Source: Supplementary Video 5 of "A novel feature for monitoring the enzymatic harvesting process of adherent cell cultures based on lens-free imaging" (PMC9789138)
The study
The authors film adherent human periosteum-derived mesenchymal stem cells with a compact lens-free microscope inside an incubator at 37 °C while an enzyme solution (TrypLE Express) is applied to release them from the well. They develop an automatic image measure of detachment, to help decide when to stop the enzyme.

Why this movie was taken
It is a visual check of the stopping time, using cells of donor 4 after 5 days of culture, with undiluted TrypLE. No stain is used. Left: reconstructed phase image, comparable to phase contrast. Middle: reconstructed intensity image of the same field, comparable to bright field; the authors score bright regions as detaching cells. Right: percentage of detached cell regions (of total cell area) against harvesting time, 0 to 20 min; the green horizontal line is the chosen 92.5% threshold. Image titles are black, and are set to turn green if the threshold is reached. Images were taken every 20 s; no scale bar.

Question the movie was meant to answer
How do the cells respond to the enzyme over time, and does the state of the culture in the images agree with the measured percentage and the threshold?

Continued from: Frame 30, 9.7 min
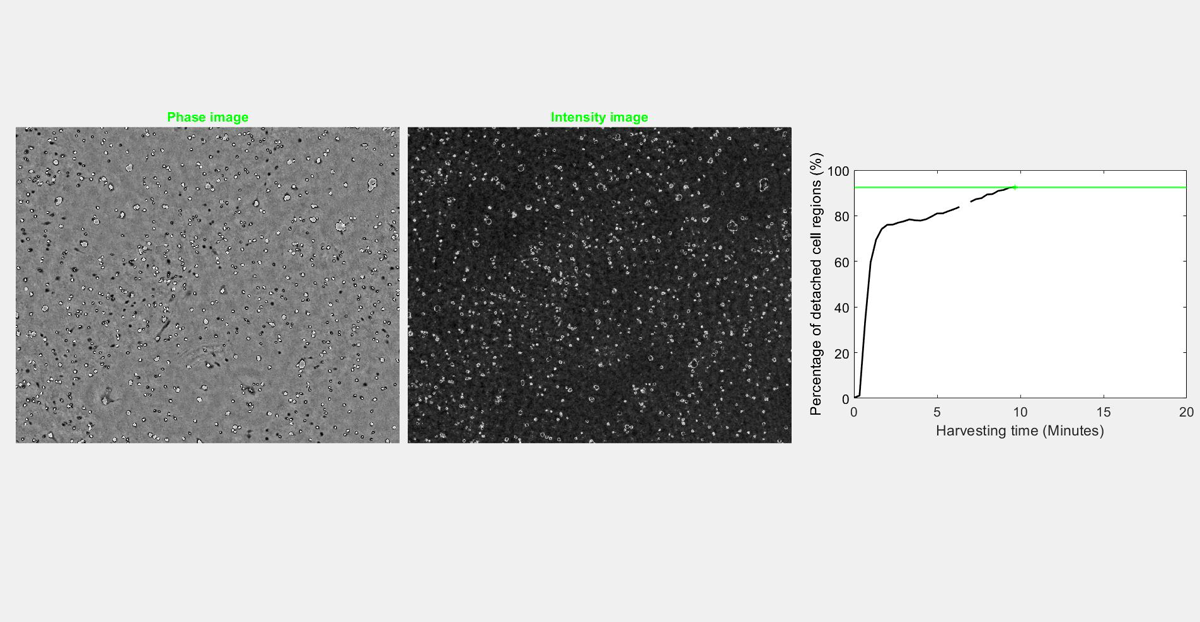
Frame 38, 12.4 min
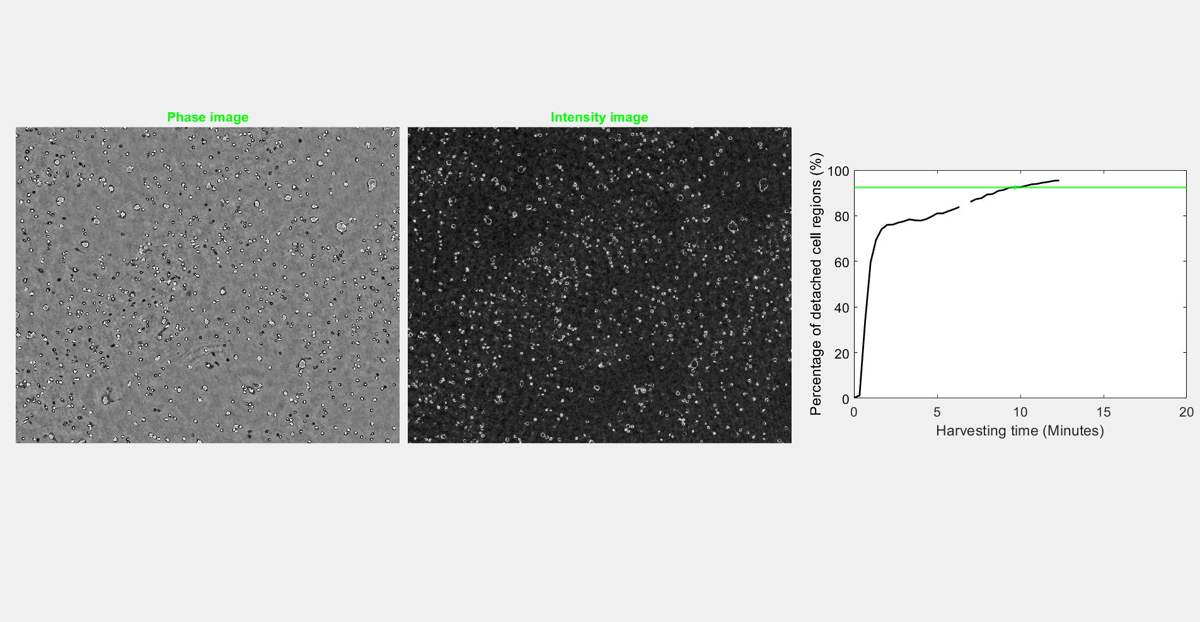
The last resistant cells are still yielding beyond the stopping point, but the score gains more slowly: it pauses briefly at the threshold, then climbs to about 95.5% by 12.4 min, roughly 1 point per minute against 2 to 3 before. With the unscored share falling from about 7.5% to 4.5%, some slowing is expected simply because fewer regions are left.

The cells do change in these extra minutes. The long cell near the central group, still stretched at 9.7 min, thickens into a bright body at one end and by 12.4 min is joined to a rounded neighbour only by a narrow bridge. Its late retraction probably means that its anchors were better protected, or that its own tension was low. About a third of the remaining dark bodies also turn bright-centred, bringing the share to about 73%, so thickening continues after the threshold is passed.

Many neighbours now lie in touching pairs and short chains. They move little, so this probably reflects rounded cells settling together or being drawn along remaining contacts and tethers.

The images support the threshold as a sustained crossing with most of the shape change already over, though not all of it. Whether the cells are free remains untested without flow or tapping. Continued protease exposure probably keeps trimming surface proteins, a cost these label-free images cannot show.

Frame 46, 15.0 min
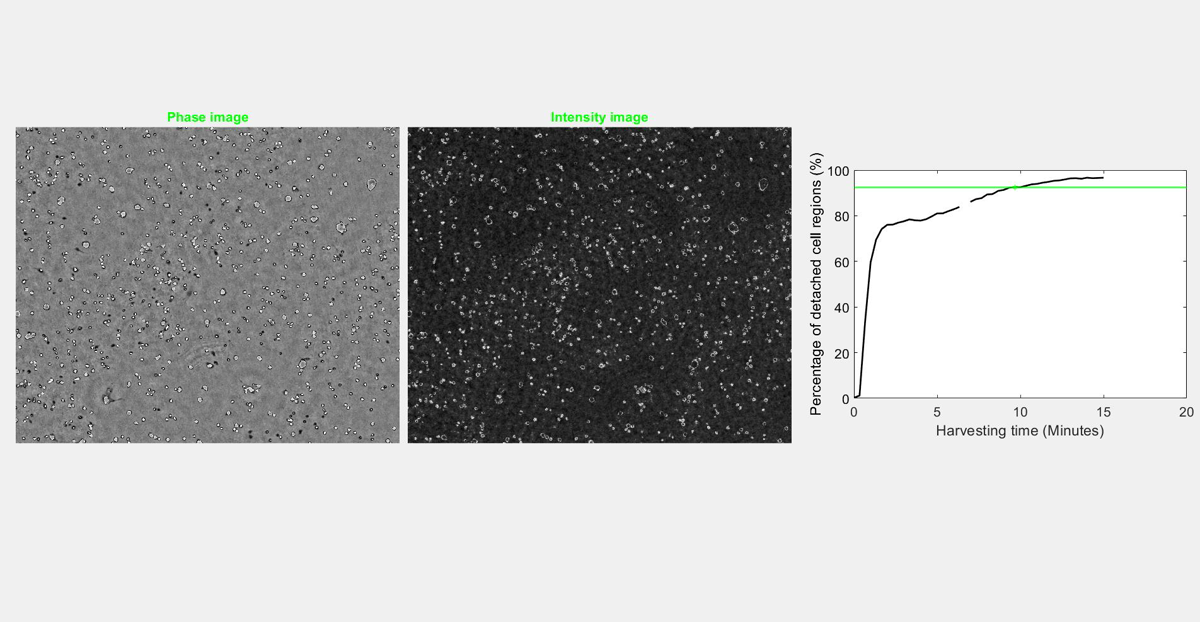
Rounding has nearly run its course, and the most conspicuous stretched cell lets go. The bridge that tied the long cell near the central group to its rounded neighbour shortens after 12.4 min and is almost gone by 15.0 min, leaving a short, thick body beside it. This cell outlasted most of the culture by more than ten minutes, which shows how widely cells of one well differ in how long they resist the enzyme.

The detached score gains about one more point, to roughly 96.5% by 13.4 min, then stays almost flat to 15.0 min, with wobbles too small to read as cell events. It is flatter than the cells: bodies with a bright phase centre rise from about 73% to 80%. Many of these cells had probably already been scored, so the measure is near saturation while thickening goes on.

The remaining 3 to 4% may be cells with well-shielded anchors, but could equally be debris, matrix remnants or rounded cells too dim to be scored. The plateau near 78% proved temporary, so this one may too.

The cells do not re-spread and stay near their places. Compared with stopping near 9.7 min, five more minutes of protease bought only about 4 points of score, which supports the threshold, although release itself remains untested.

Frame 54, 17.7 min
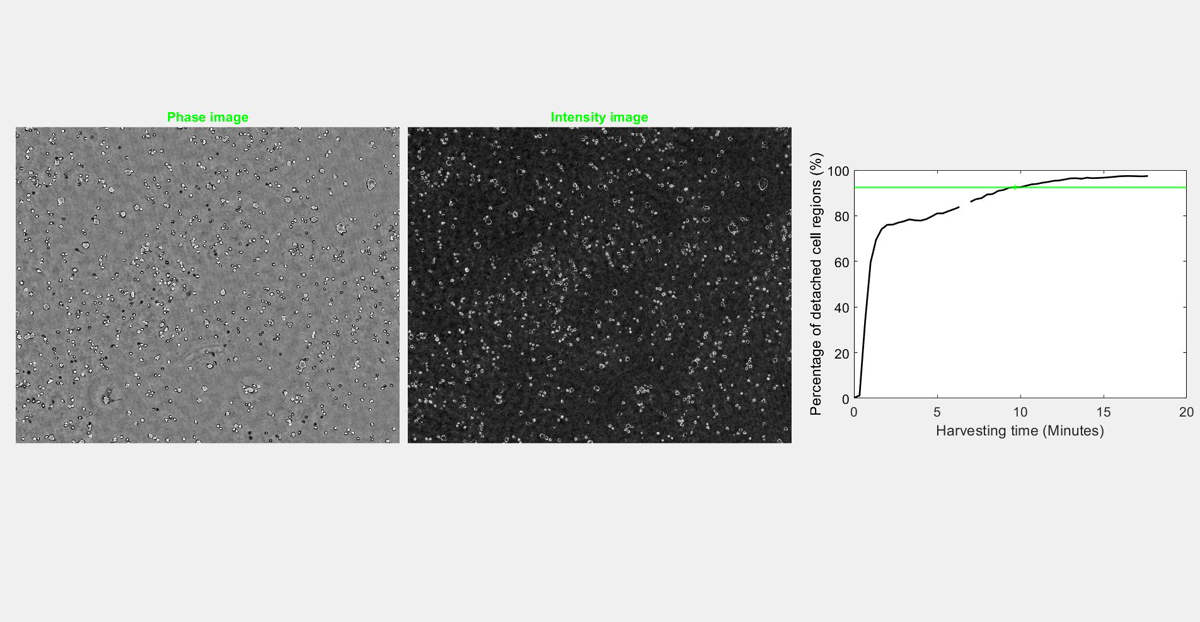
The culture has essentially finished rounding, and eight minutes of extra protease beyond the stopping point have bought only about 5 points of score. The detached score creeps from about 96.5% to 97.5% by roughly 16.4 min, then stays flat to 17.7 min. The late-yielding cell near the central group draws up from a short bar into an oval, but few other bodies change clearly, and the share with a bright phase centre stays a little above 80%. Some of the small gain may be such last cells thickening; a slight drift in the measurement could do the rest.

A few cells still resist. A large cell, or small clump, in the lower left part of the field keeps a spread process on each side, so at least some attachments outlast 17 min of enzyme.

Most rounded cells neither re-spread, as expected while protease keeps removing their grip, nor drift off; they shift by only about a quarter of a cell width. With little flow, this cannot separate freed cells resting on the bottom from cells held by thin tethers. The images still agree with the score on rounding, and nothing here argues for waiting longer than 9.7 min, though recovery after tapping or rinsing would be the real test.

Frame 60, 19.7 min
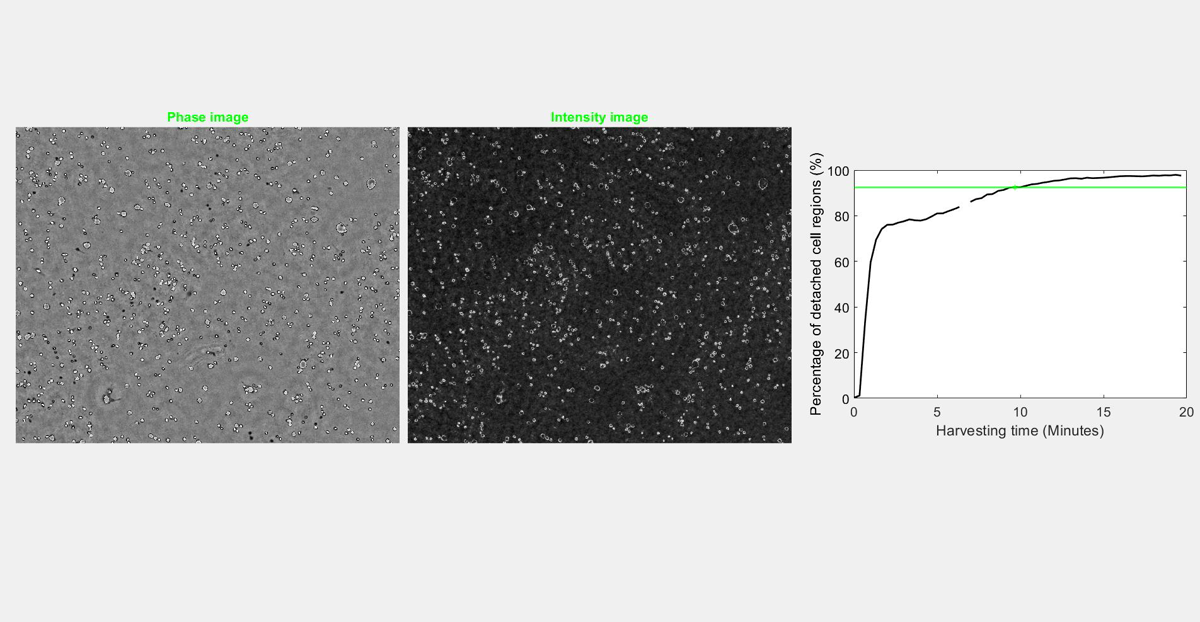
The culture ends the movie rounded, with little new response to two more minutes of enzyme. The detached score edges from about 97.5% to 98% and dips slightly at the last point, all within its usual wobble. About 85% of bodies now have a bright phase centre. The large cell or clump in the lower left part of the field still holds one process, while the material of its other process appears to gather into a small round body, so even this holdout is yielding slowly. The last 2% or so could be such cells, matrix remnants or cells too dim to score.

Over the whole run, most of the response came in the first two minutes, when stored tension probably collapsed the sheet as anchors failed. The slower rise that followed came from two visible changes: many retracted cells gradually thickened, and a few stretched cells let go one by one, the most obvious only between about 10 and 15 min. Continued digestion probably drove both. The images agree with the score that nearly all cells had lost their spread shape by the 92.5% crossing near 9.7 min, and the ten minutes since added only about 5 points. They do not show whether the cells would lift off, or what the longer exposure cost them.

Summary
Spread stem cells balance actomyosin tension against integrin anchors and neighbour contacts. TrypLE should cut the anchors' outer parts and the matrix, letting tension draw cells in. At 0.0 min the cells form an aligned, nearly confluent sheet. The first bodies compact by 0.3 min, and by 0.7 min the whole sheet recoils, with the detached score jumping from about 1% to 33%. It reaches about 69% by 1.3 min, when compact, separate cells have replaced most of the swirls; very broad cells fold in by about 2 min. The score then stalls near 78% until just past 4 min, climbs to 84% by 6.3 min, and crosses 92.5% near 9.7 min. The blank frame at 6.7 min was probably a failed reconstruction, since the cells reappear at 7.0 min. The score later levels near 98%. Bodies with a bright phase centre rise from about 28% at 1.3 min to 40% at 4 min, 65% at 9.7 min and 85% at the end, so retracted cells probably kept thickening. A few stretched cells let go late, one near 5 min and another between about 10 and 15 min. Most cells shift by no more than about a cell width, so release itself is not shown.

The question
Partly answered. The cells respond to enzyme by fast retraction followed by slow rounding, clearly shown between 0.0 and 1.3 min and in the later curve. The images agree broadly with the score: spread cells score near zero at 0.0 min, the pause from 2 to 4 min appears in the cells as well as in the curve, and almost all cells are compact by 9.7 min, when the titles change. The crossing is sustained, with only about 5 points gained afterwards. However, most cells already look retracted at 1.3 min, with a score of 69%, and about a third still have dark centres, and at least one is still stretched, at 9.7 min. So the images alone do not single out 92.5%. Nor do they show that scored cells can be lifted off, or that stopping there preserves viability.

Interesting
First, detachment has two stages, with a pause from about 2 to 4 min. Fast, contractility-dependent retraction is known from trypsin assays on fibroblasts (PMC4157833). Few cells are still stretched during the pause, so most unscored cells are retracted but not yet thick. In the companion movie of donor 3, which has a similar pause near 80%, many such compact dark bodies are marked attached; in donor 6 the sheet tears into islands and passes the threshold within about 1.5 min without a pause. The pause is clear, its cause uncertain. Blebbistatin, enzyme dilutions and live imaging of paxillin could separate tension from anchor digestion.

Second, compact bodies shift steadily from dark-centred to bright-centred, well past the threshold. I am confident of the shift. Thickening as basal attachments loosen is likely, but swelling, lifting or phase wrapping could contribute. Confocal height and volume measurements of membrane-labelled cells would test it.

Third, cells of one well differ widely: most retract within a minute, a few stretched ones hold for 5 to 15 min, and one large cell or clump keeps a process to the end. Protected anchors, low tension or extra matrix could explain this. Staining fibronectin and focal adhesions in cells fixed at 10 min would help. Rounded cells meanwhile keep their approximate arrangement and many lie in touching pairs, by retraction fibres, residual contacts or simple rest in still fluid. Controlled flow or tapping at set times, with viability and reattachment assays, would distinguish these and test the stopping point.

